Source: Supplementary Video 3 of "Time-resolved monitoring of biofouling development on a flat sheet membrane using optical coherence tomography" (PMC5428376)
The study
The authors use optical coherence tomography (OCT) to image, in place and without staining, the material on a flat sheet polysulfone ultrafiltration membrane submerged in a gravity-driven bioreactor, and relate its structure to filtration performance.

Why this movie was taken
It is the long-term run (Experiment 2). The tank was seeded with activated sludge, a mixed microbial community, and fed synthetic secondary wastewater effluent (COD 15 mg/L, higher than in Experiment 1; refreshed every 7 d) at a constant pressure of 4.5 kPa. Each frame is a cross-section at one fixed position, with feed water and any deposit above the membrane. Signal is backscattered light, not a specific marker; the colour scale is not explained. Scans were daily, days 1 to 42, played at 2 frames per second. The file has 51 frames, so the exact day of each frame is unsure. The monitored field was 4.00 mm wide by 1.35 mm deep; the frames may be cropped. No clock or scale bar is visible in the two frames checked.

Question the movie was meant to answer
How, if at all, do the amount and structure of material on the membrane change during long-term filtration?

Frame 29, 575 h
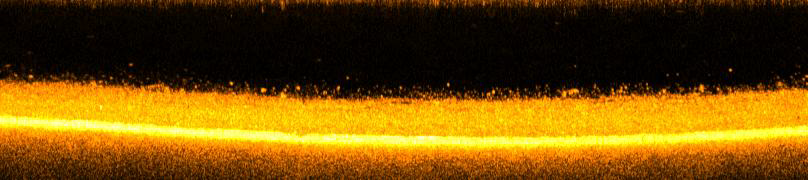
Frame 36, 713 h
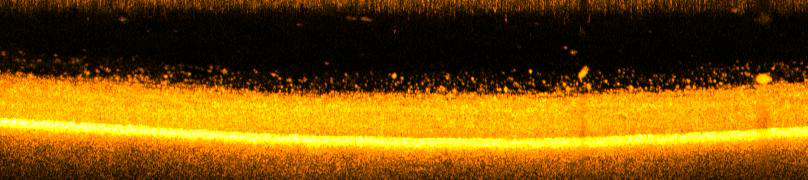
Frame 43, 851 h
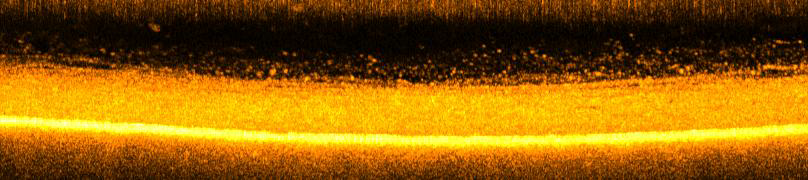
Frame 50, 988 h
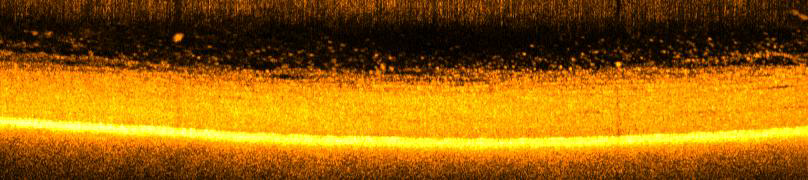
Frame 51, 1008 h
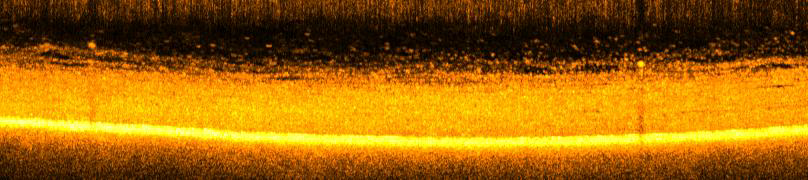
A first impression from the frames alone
A suspended speck layer above the mat is held still over short times, as if embedded in an optically invisible gel. Seen: in the near-duplicate pairs (831-851, 890-910, 929-949, 969-988 h) most fringe specks keep their places, while at less closely matched scans the pattern is new. The specks stand clear of the mat over dark space although permeate flows toward the membrane. Established: permeate flow draws unattached particles to the surface, and hydrated EPS scatters weakly. Inference: the true outer edge of the biofilm may lie well above the visible mat, in a dilute gel that OCT thickness misses. Stalked organisms or a very low flux could also keep specks aloft.

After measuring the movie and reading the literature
Specks above a membrane biofilm hold still
In four of four closely matched scan pairs, about nine in ten specks seen up to roughly 0.15 mm above a mature biofilm stayed in place, so they may belong to a loose outer biofilm, but the time between scans is unknown and no gel was shown.

The tests that would settle this cannot be run here: the time between paired scans is unrecorded, and there are no tracer beads, EPS stains or permeate-off scans. What follows is a confirmed observation with an untested cause.

Late in this 42-day run a fringe of separate specks stands above the dense mat. Four frame pairs (42-43, 45-46, 47-48, 49-50) are far more alike than any other neighbours. They are probably separate scans: noise in the darkest rows correlates at 0.21-0.41, well below the 0.8-0.9 of signal, though not zero, and different large bodies appear in every pair. In four of four pairs most specks hold still: about 501 of 561 at 3-30 px above the mat match within 2 px, against 11-16% by chance, and 39 of 52 higher up. A stricter detection rule gives 69-84% and 35-62%. Displacements equal those of mat texture.

Were the specks held, or was the gap just short? The only internal control is the large bodies. In two of four pairs they appear in or vanish from the fringe, and one higher up shifts about 40 um, while about 17 of 20 specks close to these sites match. In the other two pairs bodies moved only higher up, so the control is missing. I infer attachment, but swimmers or faster water could have moved while free specks had no time to drift.

A continuous stiff gel fits poorly with bodies entering the fringe. A soft or patchy network, filaments or stalks fit better; the pixels cannot choose. In one pair, 47-48, the fringe moved down by up to 0.15 px while the membrane did not, so it is not perfectly rigid or perfectly still.

The changed pattern between other neighbouring scans is real but uninformative, because the mat texture is largely lost too. Neither other movie has a comparable fringe; their free-water specks do not persist over 5-10 min.

The paper shows the fringe in Fig. 8a without comment and describes only an early, moving cloud layer. The nearest work opened infers that empty-looking voids within a biofilm are rich in matrix from bead motion. What is left as new is narrow: native specks held beyond the visible edge of a mature filtration biofilm, seen in four pairs of one movie. Timed scans with beads would test it.

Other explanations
1. Free specks with a gap too short for drift (about 28%). For: gap unknown; by general knowledge permeate drift is only um/s, so a sub-second gap would leave little to see. One pair even shows slight downward motion. Against: bodies moved tens of um or appeared in the fringe in 2 of 4 pairs, though swimmers or faster flow could do that.
2. Stalks or filaments without gel (about 14%). For: explains fixed specks with open space between; thin strands lie at the fringe base. Against: no stalks are resolved above it.
3. Shared or reprocessed raw data (about 3%). For: residual dark-row noise correlation of 0.21-0.41, possibly weak static signal. Against: it is far below signal correlation and different bodies appear in 4 of 4 pairs. The striped top band also repeats but carries shadows of bodies below it, so it is probably folded-over deep signal.
4. Video compression: little support; 1-4% of pixels are identical between neighbours and non-pairs match at chance.

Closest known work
Nearest opened: PMC5460257, bead microrheology in Pseudomonas fluorescens biofilm. Low-fluorescence voids are distinguished from bulk liquid by bead motion and inferred to be EPS-rich and compliant. Same: apparently empty space can be matrix. Differs: added beads, confocal, one species, no filtration, voids within the biofilm. Left as new: held native specks beyond the OCT-visible edge of a mature filtration biofilm, in one movie.
PMC7925071 (opened): beads move little in curli biofilms, even in low-density regions; added beads in thin enteric biofilms.
PMC5428376 (source, opened): early moving cloud; here the late fringe is mostly still.
PMC5445582 (opened) and PMC10141615 (opened): MBR biofilm by confocal reflection, and OCT of intermittent filtration; no held outer fringe in the passages seen.
PMC4219780, PMC7360762: not opened.
Ten searches found no report of it; open titles and abstracts only.

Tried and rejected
Duplicate scans and compression: tested, largely rejected, with residual noise correlation of 0.21-0.41 unexplained.
Speckle below the membrane as a clock: rejected, since frame 41 matches 45-46 (0.23-0.25) but not 42-44.
Downward creep as a general result: suggested by pooled windows but clear in 1 of 4 pairs after swap and self-plus-noise controls.
Loss of persistence with height: 35-62% at 30-60 px with the strict threshold rose to 75% with a deeper search of the second frame, so much of the fall is detection.
Early scans as contrast (8-10, 11-12, 13-14, 20-22): 36-48% match at 3-10 px, and near chance above 30 px; these scans are less well matched, so they do not prove that early specks were free.

